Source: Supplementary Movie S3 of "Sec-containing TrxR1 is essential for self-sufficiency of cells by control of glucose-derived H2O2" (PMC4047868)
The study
The authors compare immortalised mouse embryonic fibroblasts with floxed, functionally wild-type Txnrd1 (the gene for thioredoxin reductase 1, TrxR1), Txnrd1 knockout cells, and knockout cells re-expressing TrxR1 either with its normal selenocysteine (498Sec) or with cysteine in its place (U498C).

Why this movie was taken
It is one of four movies following cells without cell-cell contacts at the start. The cell line is not labelled; from the order in the paper this is probably the knockout re-expressing selenocysteine-containing TrxR1 (498Sec), but this is unsure. Cells were plated on fibronectin-coated 80 × 15 µm micropatterns on glass, unattached cells were washed off after 30 min, and cells were kept in high-glucose (25 mM) medium at 37 °C, 5% CO2. Differential interference contrast, no fluorescent marker, 20× objective, single panel. One image every 30 min for 60 h (120 frames). No clock or scale bar; the micropattern size gives the scale.

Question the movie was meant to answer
What becomes of individual cells of this line over the recording, and when?

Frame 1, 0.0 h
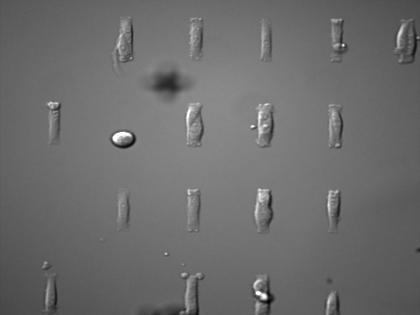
Each fibroblast is held on its own fibronectin strip, where integrins bind the ligand and actomyosin tension stretches the cell along the 80 µm axis. Most cells here are already spread end to end, thin and flat, some with a nucleus showing as an oval relief, so adhesion and the cytoskeleton are working. A few strips carry thicker, bulging cells. One near the centre is crossed by a diagonal line that could be a border between two cells or just a fold, so strict isolation is uncertain there.

To its left, one cell has rounded into a smooth, highly refractile oval. It is probably in mitosis, though a poorly attached or dying cell could look similar. A lower strip carries another compact, refractile body, whose state I cannot judge from one frame.

TrxR1 uses NADPH to reduce thioredoxin, which supports peroxiredoxins, ribonucleotide reductase and redox signalling; selenocysteine 498 is its normal catalytic residue. If this is the 498Sec line, as the paper's order suggests, the enzyme is restored. The movie tests whether single cells, in high glucose and initially without neighbours, stay spread, divide, or round up and die. DIC shows shape and adhesion, not redox state.

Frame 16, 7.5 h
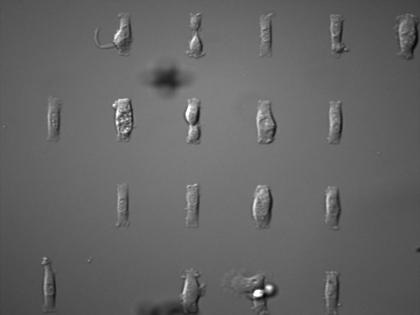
Several fibroblasts are dividing rather than dying. On the strip furthest right in the third row, a spread cell is a refractile ball at 1.0 h, two bodies joined by a neck at 1.5 h and flat by 2.0 h. The thin second cell in the top row is flat at 6.0 h, a smooth ball at 6.5 h, a cluster of blebs at 7.0 h and two bodies joined by a narrow neck at 7.5 h. This is the course of mitosis, when Cdk1 dismantles focal adhesions, cortical actomyosin rounds the cell and a contractile ring splits it; the blebs probably come from the unstable cortex during cytokinesis. The initial oval blebs in the same way at 0.5 h and is spread by 2.0 h, favouring division or late attachment over death, but its cytoplasm becomes coarsely granular between about 5 and 6.5 h, perhaps from vacuoles or stress.

In the bottom row, a ball at 5.5–6.0 h is two lobes at 6.5 h. One cell is re-spread there by 7.0 h, just as an extra rounded body appears on the next strip, perhaps its sister. The central strip carries a rounded lobe over a spread cell at 3.5–4.0 h and two lobes at 7.5 h, and the thick third-row strip shows two lobes from 0.5 to 3.0 h, so isolation was incomplete on some strips.

Most others stay spread. The refractile bodies in the bottom row persist beside a flat, off-strip lamella; whether they are dead cells is unclear.

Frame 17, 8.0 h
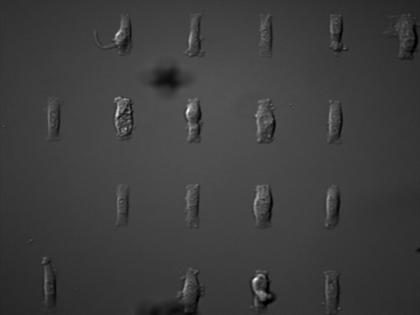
The fibroblasts are remodelling their adhesion and shape within a single half-hour, with no clear death and no new rounding. The second cell in the top row has lost its narrow neck and is one continuous, flatter body with no visible border. Its two daughters are probably re-spreading against each other as focal adhesions re-form after mitosis. On the central strip the two lobes persist while their waist widens, so two cells pressing together remains likely there.

The largest change is in the bottom row, where the off-strip lamella has withdrawn and a thick, curled body now sits on the strip beside a smaller lobe. Without fibronectin beneath it, the lamella was probably weakly anchored and pulled in by contraction; rounding for mitosis or early death cannot be excluded. Conversely, the cell at the top right extends thin protrusions beyond its strip. The granular cell stays spread, so its stress, if any, has not cost it adhesion.

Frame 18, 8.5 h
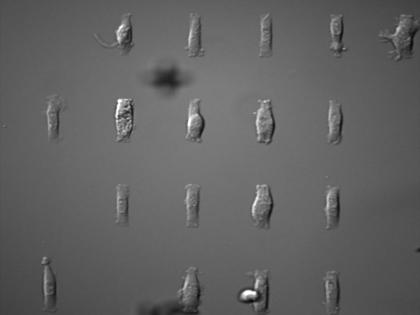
The central fibroblast strip has shifted its bulk from one end to the other within half an hour: the thick lobe that sat at the upper end at 8.0 h is now at the lower end, with a thin, flat extension above it. Two cells may have swapped places or thickness, but a single cell pushing its nucleus and cytoplasm along the strip by actomyosin contraction fits as well, so my two-cell reading is less secure.

In the bottom row, the curled mass has resolved into a flat cell spread along its strip and a compact, highly refractile body beside it. Rapid re-spreading argues against death of the strip cell. The refractile body is probably the long-standing rounded one, dead or loosely attached, though a rounded living cell remains possible.

The top-right cell has extended branched protrusions off both sides, probably exploring weakly adhesive glass. The granular cell stays spread, and no division or new death is clear.

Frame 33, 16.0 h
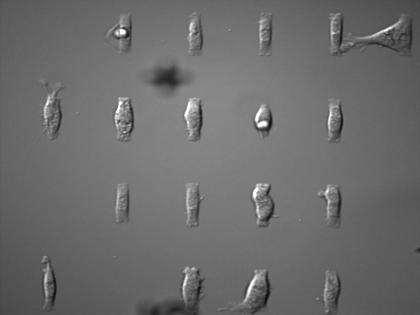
Most fibroblasts remain alive and contractile, but two strips now carry compact refractile bodies that may be dying cells. In the second row, next to the central strip, a refractile body appears by 12.0 h beside a spread cell and persists, and by 16.0 h the whole mass has contracted. A similar body at the top left also lasts from 12.0 h. Four hours is long for mitosis, so death or arrest is plausible, though neither cell has visibly lysed.

The last bottom-row cell divides: it is rounded at 12.0 h, two balls end to end at 12.5 h and re-spread along its strip by 13.0 h. The bottom-row refractile body I called probably dead was gone by 9.5 h as a bulge formed on its strip, so it may have been a living cell that re-attached.

Isolation is ending. A fibroblast from outside the view crawls in at 14.0 h, joins the leftmost second-row strip by 15.0 h and draws in its long rear processes by 16.0 h, so that strip probably holds two cells. The top-right cell withdrew its protrusions, then by 16.0 h reached the neighbouring strip. The granular cell spread off its strip and retracted, still adherent. The central mass now looks like one cell, while the thick third-row strip again shows the two lobes of its first hours, with no rounding in between, so it probably held two cells throughout.

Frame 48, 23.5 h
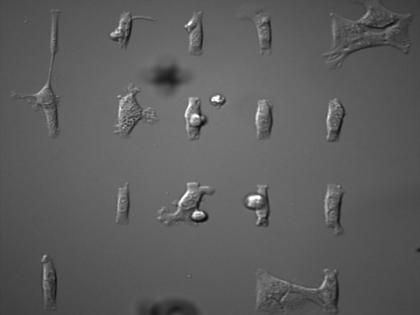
Fibroblasts are losing their isolation by migrating and dividing, while one compact body is likely dead. In the second row, the contracted mass I suspected was dying becomes two refractile bodies at 16.5–17.0 h; one is spread by 17.5 h, while the other turns granular by 20.0 h, detaches and has drifted to the central strip by 22.5 h. The strip cell therefore survived.

The leftmost bottom-row cell rounds at 16.5 h, blebs violently at 17.0 h, is two bodies at 17.5 h and flat by 18.0 h, so its blebbing belonged to division rather than death. At top right, a ball at 21.0 h becomes two elongating bodies by 21.5 h, and at lower right, two rounded cells at 22.0 h become two doublets at 22.5 h. By 23.5 h all have flattened among their neighbours, as daughters leaving mitosis should.

The second bottom-row cell spreads off its strip at 18.5 h, touches the strip above at 19.0 h and has moved onto it by 19.5 h; that strip then carries an extra, rounded body. By 20.0 h the next bottom-row cell bridges to the last strip. The cell or cells on the leftmost second-row strip reach an empty top-row strip by 21.5 h, presumably through protrusion and new integrin adhesion there. Rounded bodies on two third-row strips persist for 3.5 h, so crowding, arrest or early death is plausible. The granular cell still cycles between spreading and retraction.

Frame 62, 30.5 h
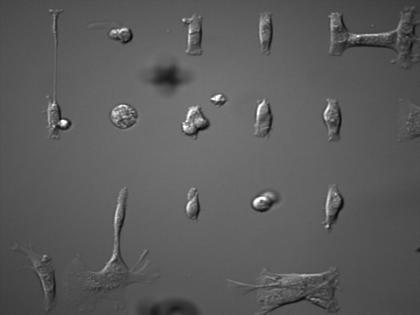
The fibroblasts are splitting into two fates: some spread and migrate between strips, while others lose adhesion. The granular cell keeps spreading and retracting until 28.5 h, then blebs over its surface at 29.0 h and is a large sphere by 30.5 h. Its still-coarse contents and weak refractility make swelling or failing adhesion plausible, but mitosis remains possible. At the top left, the strip cell lets go by 27.0 h beside the older compact body; two lobes now hold only a thin process, so both are probably dying, although division is possible. On the leftmost second-row strip, one of two cells blebs from 26.5 h and is a refractile ball by 30.0 h, while the other stays spread.

In the third row, the second-strip cell reaches its left neighbour by 25.5 h. That neighbour seems to round up under it, visible as a ball from 27.0 to 29.0 h, and re-spreads as the joined mass separates; the migrant then stretches toward the bottom row, showing strong traction. The next strip's rounded body has re-spread by 26.0 h, arguing against early death, yet the strip carries two lifted, refractile bodies from 30.0 h. The fifth second-row cell rounds at 25.5 h and is spread by 26.5 h, and a rounding at top right at 29.5 h reverses within an hour, fitting mitosis or brief detachment.

The detached body that drifted to the central strip stays there, probably dead.

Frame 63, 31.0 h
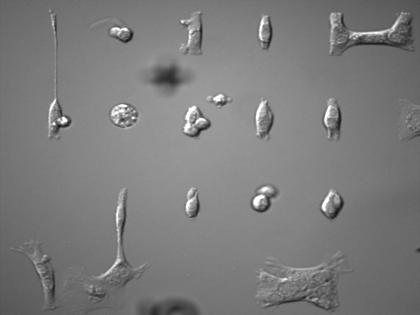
The fibroblasts still diverge, and the clearest change is loss of spreading in the rightmost third-row cell, which withdraws its lower end and thickens into a compact diamond within half an hour. Actomyosin contraction outpacing adhesion would do this; mitotic entry is possible, and only its next few hours can separate that from early death.

The small detached body beside the central strip now carries rounded side blebs. Its cortex is probably separating from the membrane, as in apoptosis, so it may have been dying rather than already dead. The central strip's mass resolves into three lobes, either crowded cells or one blebbing cell. The granular sphere stays swollen, with coarser contents inside a clear rim, which favours injury over mitosis, although lysis is not visible.

Elsewhere the cytoskeleton remains active: the lower-right group replaces its leftward protrusion with ones at the upper right, while the long process between the left strips keeps its hold with a narrower tip.

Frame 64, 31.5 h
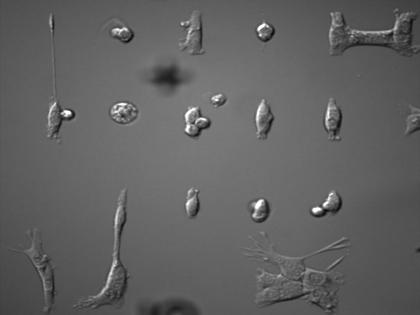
The fibroblasts are still splitting between rounding and active spreading. The third top-row cell pulls in both ends and becomes a refractile ball within half an hour, probably by dismantling its adhesions under cortical tension; mitotic entry fits, but only re-spreading or daughters would exclude early death. The rightmost third-row cell, compact at 31.0 h, now has a smaller refractile lobe beside an irregular body. That could be division, a large bleb or a second cell squeezed out, and the unequal sizes make clean cytokinesis uncertain. On the neighbouring strip, the two lifted bodies now overlap.

The detached central body has lost its side blebs. Reversible blebbing weakens my apoptosis reading, since living, poorly attached cells also bleb and retract, although dying cells can too.

Below, the lower-right group fans thin protrusions in two directions, its cell borders now clearer, while the long bottom-left cell drops its right-hand protrusion and extends leftward, showing working actin and traction. The granular sphere is essentially unchanged.

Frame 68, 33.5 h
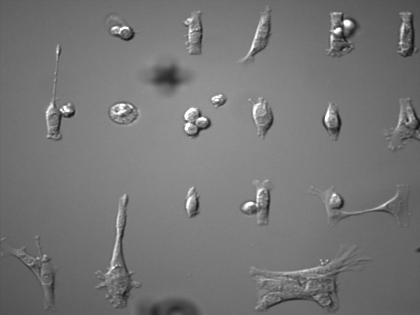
Several rounded fibroblasts recover spreading, so most of the recent rounding was reversible. The third top-row cell becomes two equal lobes along its strip at 32.0 h and is flat by 32.5 h, strongly favouring mitosis over early death. At the right end of the second row, partly out of view, a spread cell gives way to two refractile bodies by 32.0 h and a flat sheet by 33.5 h, probably another division. The rightmost third-row mass flattens by 32.0 h, then pulls out a thin bridge and fans onto the next strip by 33.5 h, so actin protrusion and integrin adhesion still work. The body thickening behind it may be a second cell rounding. On the neighbouring strip, one of the lifted bodies has re-spread while the other clings to its side.

At top right, the bridge between strips has gone by 32.5 h and a refractile body sits beside the left strip, either recoiling after adhesion broke or rounding for mitosis. It is two unequal bodies by 33.0–33.5 h, so division is possible.

The failing cells do not recover: the granular sphere's contents clump inside a wider clear rim, consistent with degeneration, and the central trio stays rounded. The leftmost second-row cell's long process is retracting, its tip slipping down the strip above, while the body beside the cell turns lumpy, perhaps from blebbing.

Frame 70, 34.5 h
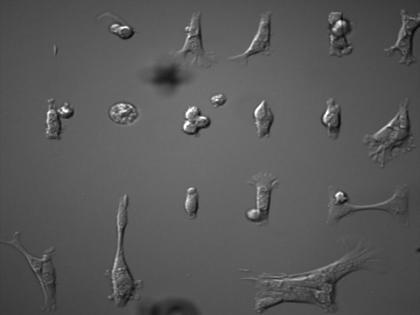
The fibroblasts remain split between active migration and failing adhesion, and one cell tears its own process. The leftmost second-row cell's process thins to a thread at 34.0 h and is gone by 34.5 h, leaving a fragment on the strip above. The tip's adhesion probably outlasted the thread as contraction pulled the cell body back.

The rightmost second-row group, re-spread after its earlier rounding, carries one rounded body at 34.0 h and is a broad, ruffling sheet by 34.5 h. A late daughter regaining adhesion fits, as does a brief recoil. The second top-row cell fans off its strip, and the third stretches off its own.

In the third row, the rounded body behind the bridging cell shrinks and turns lumpy, supporting a separate cell and suggesting apoptotic blebbing. The two bodies at top right are now one prominent mass on the strip, so my division reading there is weaker. The granular sphere's contents have spread out again, so clumping was not progressive, but it remains swollen.

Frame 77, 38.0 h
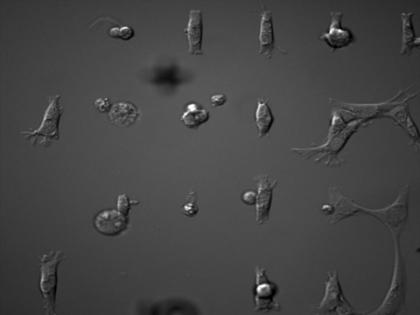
The fibroblasts now show their clearest death. The long cell between the third and bottom rows is still stretched at 35.5 h, but by 36.0 h its lower part has let go and is covered in blebs; by 37.0 h it is a smooth, swollen sphere, still enlarging at 38.0 h, beside a small spread remnant, probably the strip's original cell. Cortical contraction and blebbing, then loss of volume control, fit apoptosis passing into secondary necrosis, although primary necrosis is possible. Its resemblance to the older granular sphere, which loses contrast abruptly at 37.0 h, favours death there too.

The second-strip cell in the third row blebs at 35.5 h and shrinks to a granular body, probably by apoptosis. The blebbed body behind the bridging cell smooths at 35.0 h, then shrinks, so it is probably dying. The lumpy body on the leftmost second-row strip detaches at 35.0 h and comes to rest against the granular sphere, while the cell it leaves behind re-spreads.

Survivors keep migrating. The right second-row group rounds into two bodies at 35.5 h, re-spreads within half an hour (division or recoil), then joins the compact neighbour by 37.0 h. In the lower-right group, two blebbing, refractile bodies at 37.0 h are flat at 37.5 h, a brief rounding that could be late division; the group then splits. One cell reaches the bridging cell above, while another rounds by 38.0 h, its fate open.

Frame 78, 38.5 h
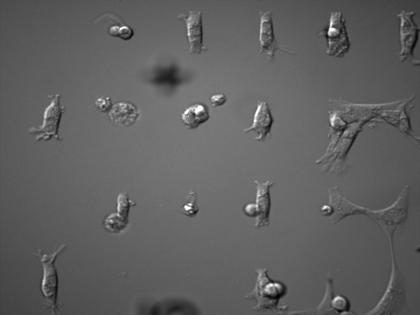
The fibroblasts are still dividing and dying side by side. The rounded bottom-row body becomes two closely apposed lobes within half an hour, beside a spread cell. This fits cytokinesis, when the actomyosin ring pinches one mitotic cell into two, though re-spreading daughters are still needed to confirm it. Its right-hand neighbour pulls in its flat body to a smooth, refractile ball, leaving a thin process attached, which probably marks mitotic entry. In the fourth top-row strip, the large rounded mass flattens, leaving a small bright body on top, so most of that cell recovered.

In the third row, the swollen sphere shrinks abruptly and loses its smooth outline, becoming granular, while the small spread remnant persists. Its membrane has probably ruptured and released fluid, supporting necrosis, although DIC cannot show permeability directly.

The right second-row group withdraws its long leftward protrusion and fans downward, so its actin and adhesions still turn over. The bridging cells hold their links, and the other rounded bodies show no recovery.

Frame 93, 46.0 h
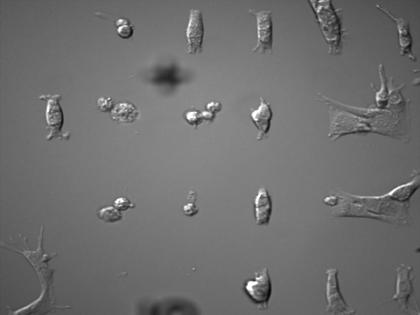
The surviving fibroblasts divide, recover from rounding and exchange places, while the failing ones shrink or fragment. The second top-row cell is a smooth ball at 39.0 h, a lobed, blebbing cluster at 39.5 h, then a spread cell carrying a rounded lobe until 41.0 h; by 42.0 h the strip is flat, with a border soon visible across it, so two daughters probably share it. The rounded lower-right cell becomes two elongating bodies beside a spread strip cell at 39.0 h, all flat by 39.5 h, which also fits mitosis.

The right second-row group sends a process down to the bridging cell by 39.5 h, which thins to a thread and lets go by 43.5 h. A cell then crawls down beside it, touching the third-row pair at 45.0 h. By 46.0 h that pair carries an extra body, probably this migrant.

The bottom-row mass stays thick and refractile, so the cytokinesis I suggested there is unconfirmed. The clinging third-row body is absorbed into the strip's outline by 42.0 h, probably re-attaching.

The central mass opens into a chain of lobes reaching the detached body by 39.0 h, blebs at 40.5 h and does not recover, fitting apoptotic fragmentation. The spread remnant beside the collapsed sphere rounds by 41.0 h and stays compact, probably dying too. The third-row granular body barely changes, consistent with a corpse.

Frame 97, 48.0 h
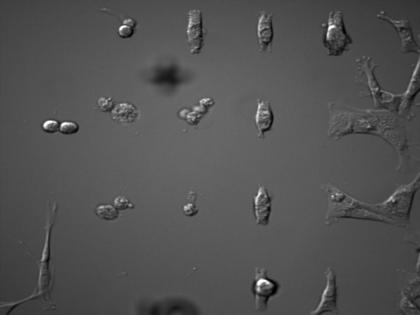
The leftmost second-row fibroblast gives the movie's clearest division. It is spread at 46.5 h, a smooth refractile ball by 47.0 h, and two equal, smooth bodies by 48.0 h, as expected when mitotic rounding is followed by actomyosin ring cleavage. The daughters lie across the strip rather than along it, perhaps because the weakly held ball turned. If this is the cell that tore its process earlier, it kept its ability to divide.

The fourth top-row cell pulls back onto its strip by 47.0 h and thickens around a refractile lobe, its fate open. The second-row cell right of the dying trio flattens its lobe and recovers. The trio itself turns lumpy and less refractile, supporting late death. The bottom-row mass looks like a rounded cell on a spread one, weakening my cytokinesis reading.

The lower-left cell replaces its branched front with one long protrusion. In the third row, the bridging sheet now overlaps the small granular body, perhaps spreading beneath it or engulfing it.

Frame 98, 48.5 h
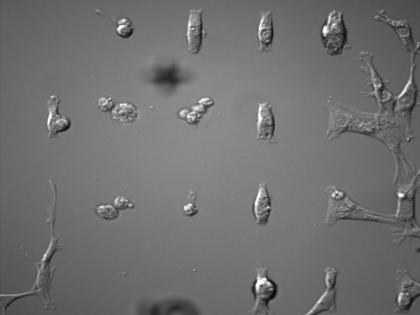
The dividing second-row fibroblast is completing a viable division: one daughter has re-spread along the strip within half an hour, while its sister is still a smooth, rounded lobe at its side. As Cdk1 activity falls after mitosis, focal adhesions normally re-form. Here fibronectin probably guides the first daughter back into line, while the second, lying mostly off the strip, has less ligand to grip. This strengthens the division reading, although whether both daughters survive is still open.

The lower-left cell lengthens its protrusion by roughly half a strip length, narrowing it as it goes, probably along the empty fibronectin strip of the third row. The right second-row group pushes several thin processes toward the third-row pair, whose bridge has narrowed under tension; the small granular body remains distinct there, so engulfment is not shown.

The fourth top-row cell and the bottom-row mass stay thick, their fates unresolved. The dying bodies barely change and show no recovery.

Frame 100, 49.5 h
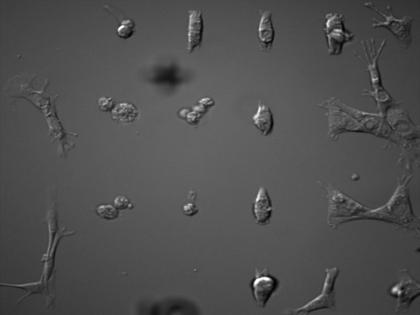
The second-row division is now probably complete: the rounded sister has flattened by 49.0 h, and the daughters form one elongated, spread mass that by 49.5 h extends lamellae past both ends of the strip. Their border is not clear, but rapid re-adhesion, with no lobe left rounded, supports successful mitotic exit.

The right second-row group trades long reaches for spreading. By 49.0 h it has withdrawn its processes toward the third-row pair, and its upper-right cell has lost its long extension and thickened; by 49.5 h that cell is flat, with a visible nucleus. Release and recoil of a tensed process explain this well. The column above briefly touches the fourth top-row cell at 49.0 h, then parts, leaving a fan of thin fibres, either retraction fibres or filopodia.

That top-row cell flattens in part. The second-row cell right of the dying trio contracts again, so its recovery was not lasting, and the bottom-row mass draws in its lower foot. The dying bodies stay unchanged.

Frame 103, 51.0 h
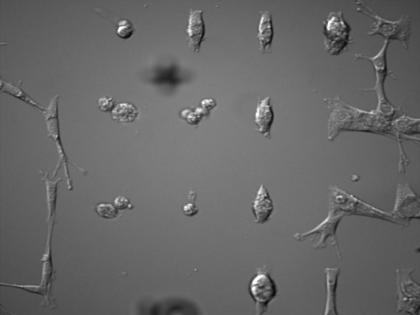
The second-row division has produced two motile daughters, now pulling apart. A border appears between them at 50.0 h; by 51.0 h one crawls off the strip, away from the array, joined to its sister by a narrow neck. The sister sends branched processes to the tip of the lower-left cell, whose long column has dropped its side branch. Both daughters therefore have working actin and adhesion, which strengthens the case for viable division.

On the right, contacts turn over within one frame. The second-row group reaches the third-row pair at 50.0 h and lets go by 50.5 h, while the column above joins the top-right cell and stays joined. The left third-row cell, freed at its lower edge, fans out toward the bottom row, presumably Rac-driven protrusion onto weakly adhesive glass.

The bottom-row mass rounds into a smooth ball by 50.5 h, from mitosis or lost adhesion, while the lower-right refractile lobe flattens, showing recovery. The fourth top-row cell briefly reaches its neighbour, then contracts. The dying bodies do not recover.

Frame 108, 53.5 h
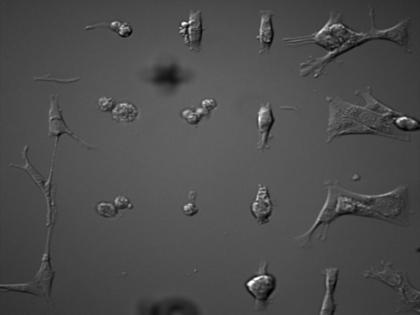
The fibroblasts are still mostly motile, while new failures appear on two top-row strips. At left, the daughters part by 51.5 h and one crawls out of view. Her sister stays spread, linked to the lower-left cell by a thinning strand, so both daughters outlived the division by several hours.

On the right, the column's cell body climbs to the top-right strip by 52.0 h, leaving a tether that thins to a thread at 52.5 h and is gone by 53.0 h, probably broken as actomyosin pulled the rear forward. The thick fourth top-row cell spreads from 52.0 h and sends out long processes, a recovery that argues against early death.

On the second top-row strip, probably shared by two daughters, a cluster of blebs bulges from one side by 53.5 h while a cell beneath stays spread, possibly early apoptosis of one daughter, although such blebs can be reversed. At the top left, one of the two smooth lobes turns coarsely lumpy at 53.0 h and stays so, which probably marks its late breakdown. A right second-row cell becomes a refractile ball within the last half-hour, which fits mitotic entry. The bottom-row mass flattens at 51.5 h but is round again by 52.0 h without clear daughters, so unstable adhesion now seems likelier than mitosis.

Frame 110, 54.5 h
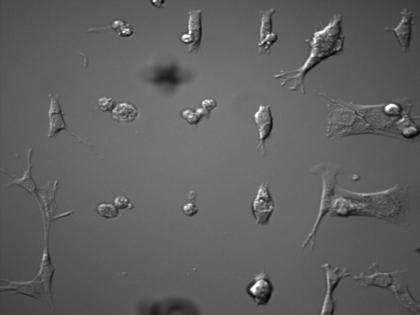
The right second-row group is dividing. Its refractile ball is two adjoining round bodies by 54.0 h, and by 54.5 h these are joined by a flatter, re-spreading region, which fits cytokinesis and supports the mitotic entry I proposed. Its upper neighbour withdraws its process, thickens by 54.0 h and is a smooth ball by 54.5 h, probably entering mitosis in turn as adhesions disassemble and the cortex stiffens. The flat cells beneath stay spread, so this is not general loss of adhesion.

The bleb cluster on the second top-row strip becomes one smooth body by 54.0 h, while the strip cell stays spread. This fits one of two cells losing its grip and rounding off a shared strip, from crowding or early death, while the other keeps its adhesion. The third top-row cell grows a lumpy lobe by 54.5 h, its fate open.

The fourth top-row cell lets go of its right-hand neighbour and pulls toward a branched front. At left, the strand linking the sister to the lower-left cell has gone by 54.0 h. The dying bodies barely change.

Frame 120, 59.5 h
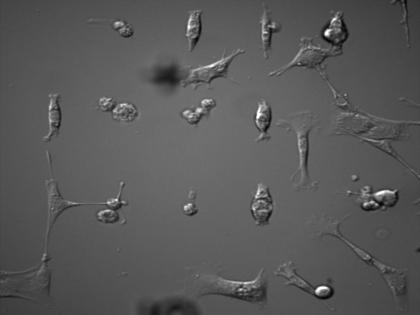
The right second-row group completes its divisions. Two small, paired bodies from the upper ball sit over the flattening cells at 55.5–56.0 h, and by 58.0 h everything there is thin and elongated. Both daughter pairs have probably rebuilt adhesions within about three hours, strengthening my mitosis reading.

The fourth top-row mass was at least two cells: it stretches into a dumbbell at 57.0 h, and by 57.5 h one cell is free and crawls away while two refractile lobes stay, probably recoiling as the link broke. Another cell now touches that mass, tethered to the second-row group and probably a migrant from it. In the third row, the left cell is free by 57.5 h and migrates toward the second row; its flat partner is still spread at 59.0 h and has collapsed into refractile lobes by 59.5 h, from division, recoil or early death.

The bottom-row mass spreads from about 56.5 h and is elongated by 59.5 h, so its rounding was reversible. Its neighbour acquires a smooth ball, possibly entering mitosis. At left, the lower-left column's process reaches the third-row compact bodies at about 55.5 h, and the smaller shifts, probably pulled or overgrown. The other dying bodies stay inert.

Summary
Integrins hold these fibroblasts to fibronectin while actomyosin tension stretches them along the strips. Most were spread at 0 h and looked viable through the first day. Within that day at least six cells rounded, split into two bodies, often through a burst of blebs, and re-spread within 1–2 h, so they were dividing. A migrant reached an occupied strip at 14.5 h, and from about 16 h cells bridged strips, so isolation was lost; by 23.5 h several had joined or changed strips.

Fates then diverged. An increasingly granular cell blebbed at 29 h, became a swollen sphere by 30.5 h and never recovered. The central cells rounded at 31 h and had opened into a chain of lobes by 39 h. A long, motile cell blebbed at 36 h, swelled by 37 h and collapsed by 38.5 h, while a nearby cell blebbed at 35.5 h and shrank. The survivors kept migrating, tearing tethers and dividing, for example at 31.5–32.5, 39–41.5, 47–49.5 and 53.5–58 h. At 59.5 h spread, motile cells coexist with inert bodies, and cells cover about 27% of the field against 15% at the start.

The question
This movie answers it partly. Individual cells of this line have mixed fates: most founders spread and stay alive for at least the first day, many divide and migrate, and a minority die, mainly between about 27 and 42 h. By 59.5 h roughly five original sites carry only compact, apparently dead bodies, against many spread cells elsewhere. The frames at 29–31, 36–38.5 and 39–46 h show the failing cells, and those at 1–2, 6.5–7.5, 12–13, 16.5–18 and 47–51 h division. So the line does not fail uniformly.

Exact rates are uncertain: 30 min sampling, cells leaving view, shared strips and no viability marker limit tracking. The companion movies, also unlabelled, set the range: in S1 cells likewise multiply and spread, in S2 nearly every cell in view ends as a compact body, and S4 lies between. This movie belongs with S1, which would suit a line with working TrxR1, but I cannot attribute survival to the 498Sec form without knowing which line is which.

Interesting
First, one cell was coarsely granular by about 6 h, stayed adherent and contractile until 29 h, then blebbed and swelled. This could be slow vacuolation or oxidative injury preceding necrosis. I am fairly sure of the sequence, unsure of the mechanism. Propidium iodide, LysoTracker and a roGFP redox sensor, with caspase or ferroptosis inhibitors, would test it.

Second, fibroblasts increasingly crossed the glass between strips. They may deposit their own fibronectin, or serum proteins may adsorb there. The migration is clear, the cause a guess. Staining for cell-derived fibronectin, or using PEG-passivated gaps and fibronectin-null cells, would separate these.

Third, late in the movie off-strip cells were mostly flat, while many cells still on strips were thick and refractile, and several on-strip cells died. Several failing bodies came off strips that probably held two or more cells, such as daughters or migrants, so crowding on a small adhesive area might lower survival, or healthier cells may simply escape; one motile cell also died, so confidence is low. Comparing strip widths and deliberately paired cells, with lineage tracking, would test it.

